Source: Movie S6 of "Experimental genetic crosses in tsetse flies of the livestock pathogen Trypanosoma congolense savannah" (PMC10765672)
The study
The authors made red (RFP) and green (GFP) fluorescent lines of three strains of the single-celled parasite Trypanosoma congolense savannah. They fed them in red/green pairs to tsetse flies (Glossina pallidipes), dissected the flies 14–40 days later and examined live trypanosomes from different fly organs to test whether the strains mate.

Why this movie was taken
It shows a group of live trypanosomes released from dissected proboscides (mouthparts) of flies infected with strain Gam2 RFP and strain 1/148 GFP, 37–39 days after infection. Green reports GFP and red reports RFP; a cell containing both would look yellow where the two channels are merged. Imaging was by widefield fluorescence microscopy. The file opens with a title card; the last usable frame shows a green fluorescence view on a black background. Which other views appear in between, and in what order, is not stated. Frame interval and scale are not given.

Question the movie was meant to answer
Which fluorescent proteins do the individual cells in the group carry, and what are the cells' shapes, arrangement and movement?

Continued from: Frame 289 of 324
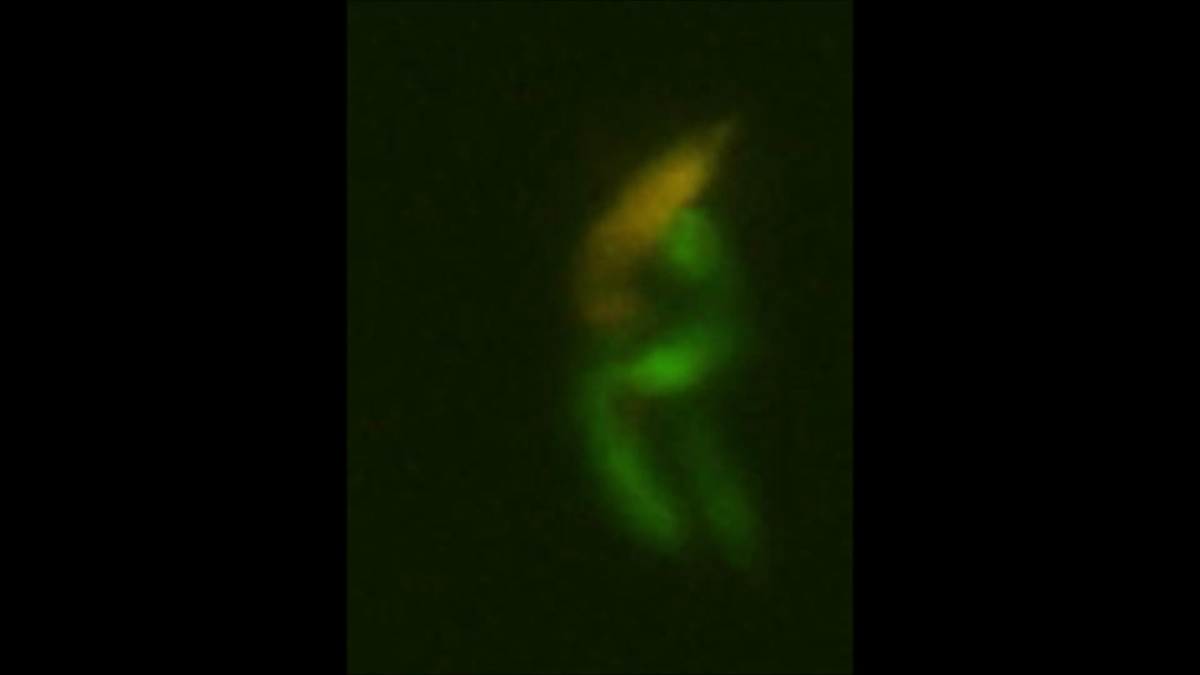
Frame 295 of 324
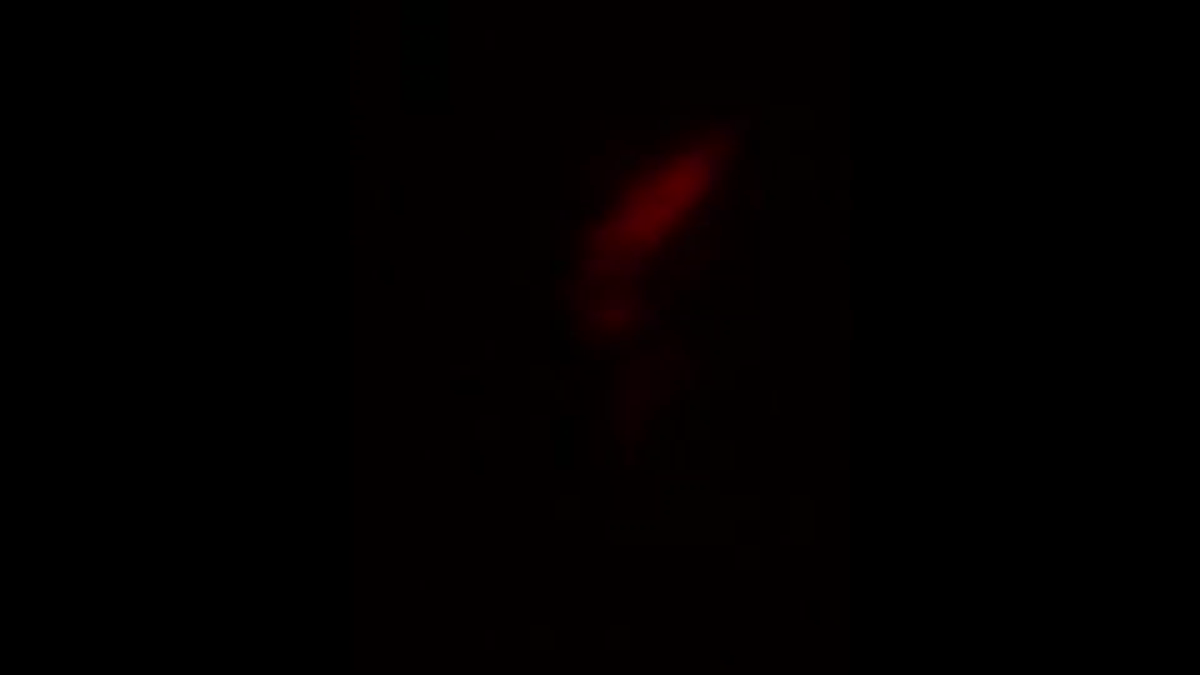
RFP now appears alone, and it is concentrated in the double-labelled trypanosome. The signal fills that cell's tapered outer body in the same position as before, so this is a change of channel rather than a new movement. RFP continues through a dim waist to a second patch at its inner end, which fits one curved cell dipping out of focus, although a separate RFP-positive cell is still possible.

The neighbour and the inclusion-bearing cell show no RFP above background, and the upper GFP cell shows none that can be told from the glow of the cell crossing it. GFP is therefore not spilling noticeably into the RFP view, and these cells are effectively GFP-only at this sensitivity.

A much fainter RFP wedge lies beneath the transverse cell, in the GFP-poor gap where the small central cell lay, supporting the trace I suspected in that cell. It could be a weak or defocused RFP-positive cell, so the cluster may not be just GFP-only plus one double-labelled cell. The GFP view must still confirm GFP in the RFP-bright cell.

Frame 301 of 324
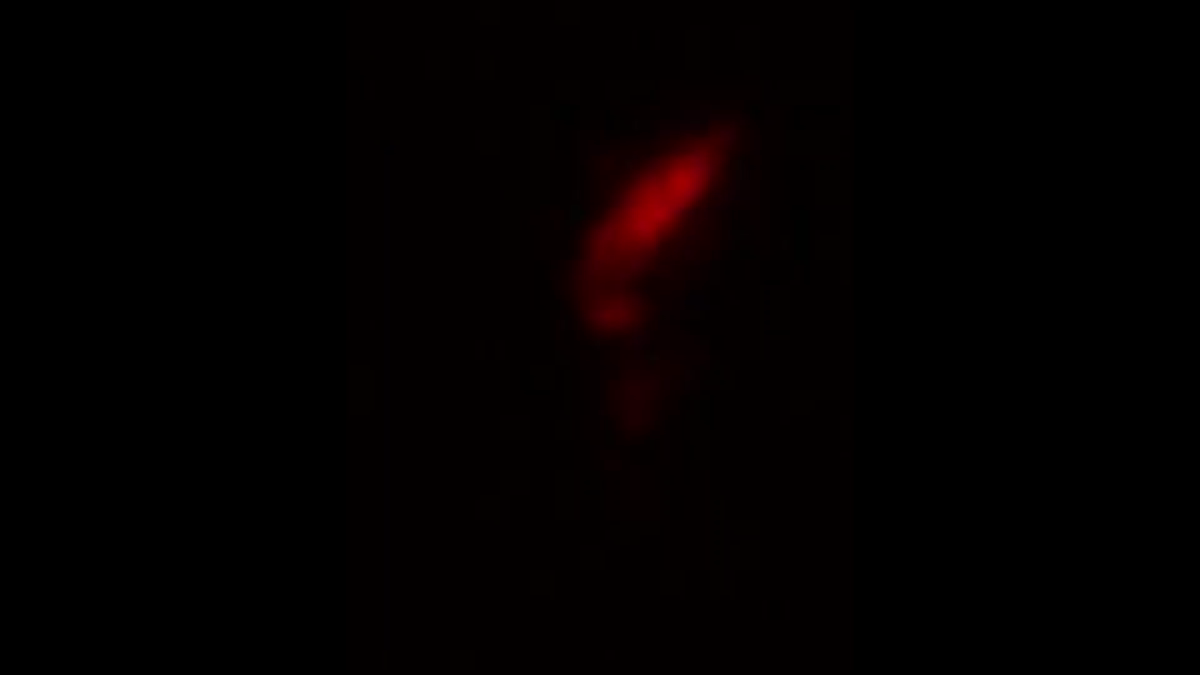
The RFP-bearing trypanosome has not visibly moved. Its tapered tip, thick body and bent inner end keep their positions while the whole pattern becomes about 1.9 times brighter in one step. Protein synthesis would not act so abruptly and evenly, so this is a brighter exposure. A cell that beat so vigorously earlier keeps the same pose across successive exposures, so it has paused or is pressed against its neighbours.

The clearer view strengthens the one-cell reading. RFP runs without a break from the outer body through the dim waist to the inner patch, as expected of a protein spread through one curved cell, with thickness and focus making it uneven. A second RFP-positive cell touching its inner end is not excluded.

The faint wedge near the small central cell persists and brightens too, so it is probably real signal: a weak or out-of-focus RFP-positive cell, or scattered light. The GFP-positive companions still show no clear RFP, so nothing indicates that the cluster shares cytoplasm widely. GFP in the RFP-bright cell still needs its own view.

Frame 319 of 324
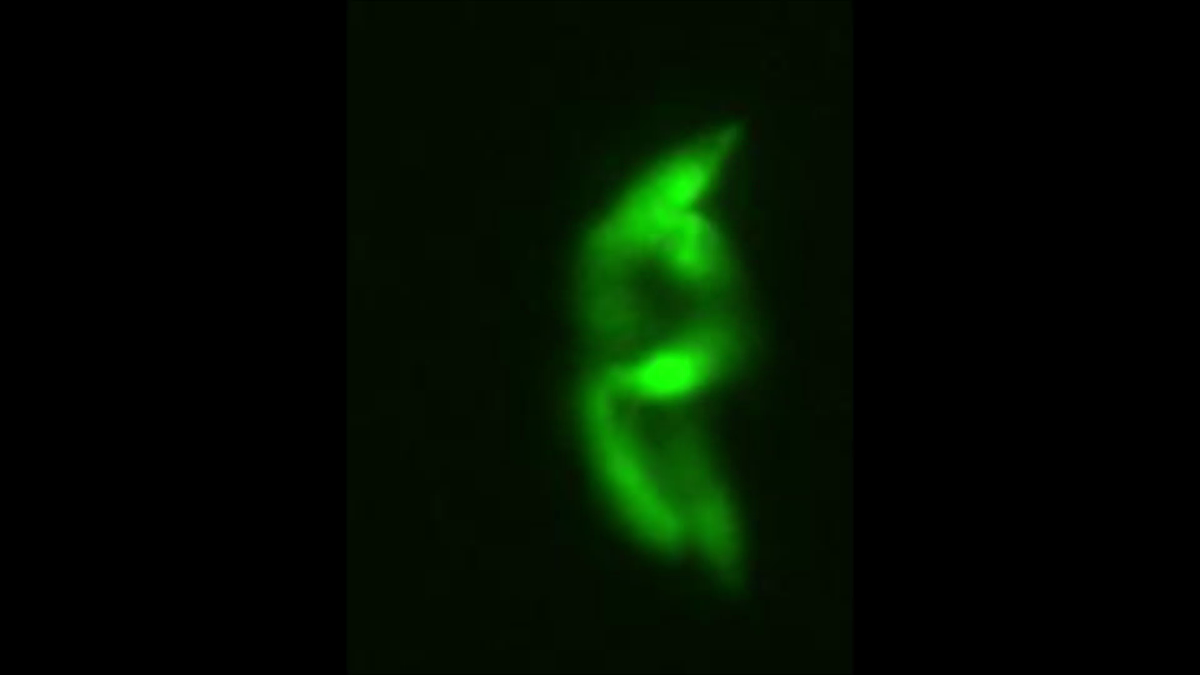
The RFP-bearing trypanosome also carries GFP, the confirmation still missing from the separate views. GFP fills the same tapered tip and thick body that RFP filled, including the tip beyond its overlap with the upper cell, so a neighbour's GFP cannot easily explain it. RFP leakage is also unlikely: in a companion movie of the same cross, an RFP-only cell is almost dark in the GFP view. The match makes this cell probably a hybrid of Gam2 and 1/148, or a descendant of one. A recently fused cell could look the same, so nuclear staining and genotyping would be needed to distinguish them.

GFP continues around the bent inner end but rises only slightly where RFP has its inner patch, which leaves a second RFP-bearing cell possible there. The upper body, transverse cell, neighbour and inclusion-bearing cell are GFP-positive without clear RFP, so each could be 1/148 or a hybrid that inherited only GFP. GFP dips at the faint RFP wedge, and what remains could be glow from the cells on either side, so an RFP-only cell remains possible but unproven.

No cell visibly moves; the final brightening doubles every cell's GFP in one step, so it is a change of exposure.

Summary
*T. congolense* cells in this proboscis cluster swim by flagellar beating, but here beating swings them around a shared base. In phase-contrast-like views (frames 91–259), several elongated cells converge by their narrow ends, which fits flagellar attachment, although dissection tangling is possible. One cell settles beside a neighbour, swings roughly 45–50° away by frame 127, then repeatedly tips end-on and back without escaping. The neighbour bends into an S-shaped wave (175–217) and settles beside the inclusion-bearing cell by 259, while other cells barely move. A small central cell overlaps another and then separates from it optically, so contact did not prove fusion.

Fluorescence views (265–319) show that the cells differ in content. Mixed RFP and GFP signal lies where the swinging cell had been, then appears in a sharper, slanted body by 277, most likely because the cell swung across, although the path between exposures is not shown. RFP alone (295–301) and GFP alone (319) fill that body. Brightening comes in single steps of about twofold that affect all cells alike, so it reflects exposure, not protein synthesis.

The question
Partly answered. One tapered, curved cell carries both RFP and GFP: the two signals share its outline before and after it moves (271, 289), and the RFP-only (295–301) and GFP-only (319) views agree. In a companion movie of the same cross, an RFP-only cell is almost dark in the GFP view, so leakage is an unlikely explanation. At least three other bodies carry GFP without clear RFP. A second, weakly RFP-positive cell is possible, and the cell count is uncertain because bodies overlap.

The cells are elongated, tapered and flexible, converge at a crowded centre, and move unequally: two clearly swing or bend and a small central one tilts, while others stay almost still (91–259). The double-labelled cell is probably a hybrid or its descendant. The movie shows neither fusion nor genotype, and cannot distinguish parental 1/148 from GFP-only hybrids.

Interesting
1. The uppermost body in the phase view has no clear fluorescence where it lay (compare 259 with 265–271; afterwards the double-labelled cell covers that place). It could be a hybrid that inherited neither transgene, a cell with silenced expression, or one that moved or lost focus. It might also be part of the upper GFP-positive cell, since proboscis epimastigotes can have long, transparent posterior extensions (PMC3384477). Confidence is low. Simultaneous phase and two-channel imaging, then single-cell genotyping, would test this.

2. Beating cells stay tethered by their narrow ends (133–259), which suggests strong flagellar attachments. *T. congolense* epimastigotes are known to attach to surfaces by hemidesmosomes (PMC3384477), but whether that junction holds these cells together is unknown. Confidence is moderate for tethering, low for its mechanism. Flagellar-membrane labelling, electron microscopy and gentle flow could separate adhesion from tangling. Tracking individual cells would show whether the still ones are weakened or held.

3. RFP has an inner patch where GFP barely rises (301 versus 319), and a faint RFP wedge lies where the small central cell lay, at a dip in GFP. These could be RFP-bearing partners beside GFP cells, or effects of focus and timing. Confidence is low for the patch, and moderate that the wedge is RFP in the small central cell. Simultaneous optical sectioning with membrane, nuclear and kinetoplast stains would resolve cell boundaries and number.

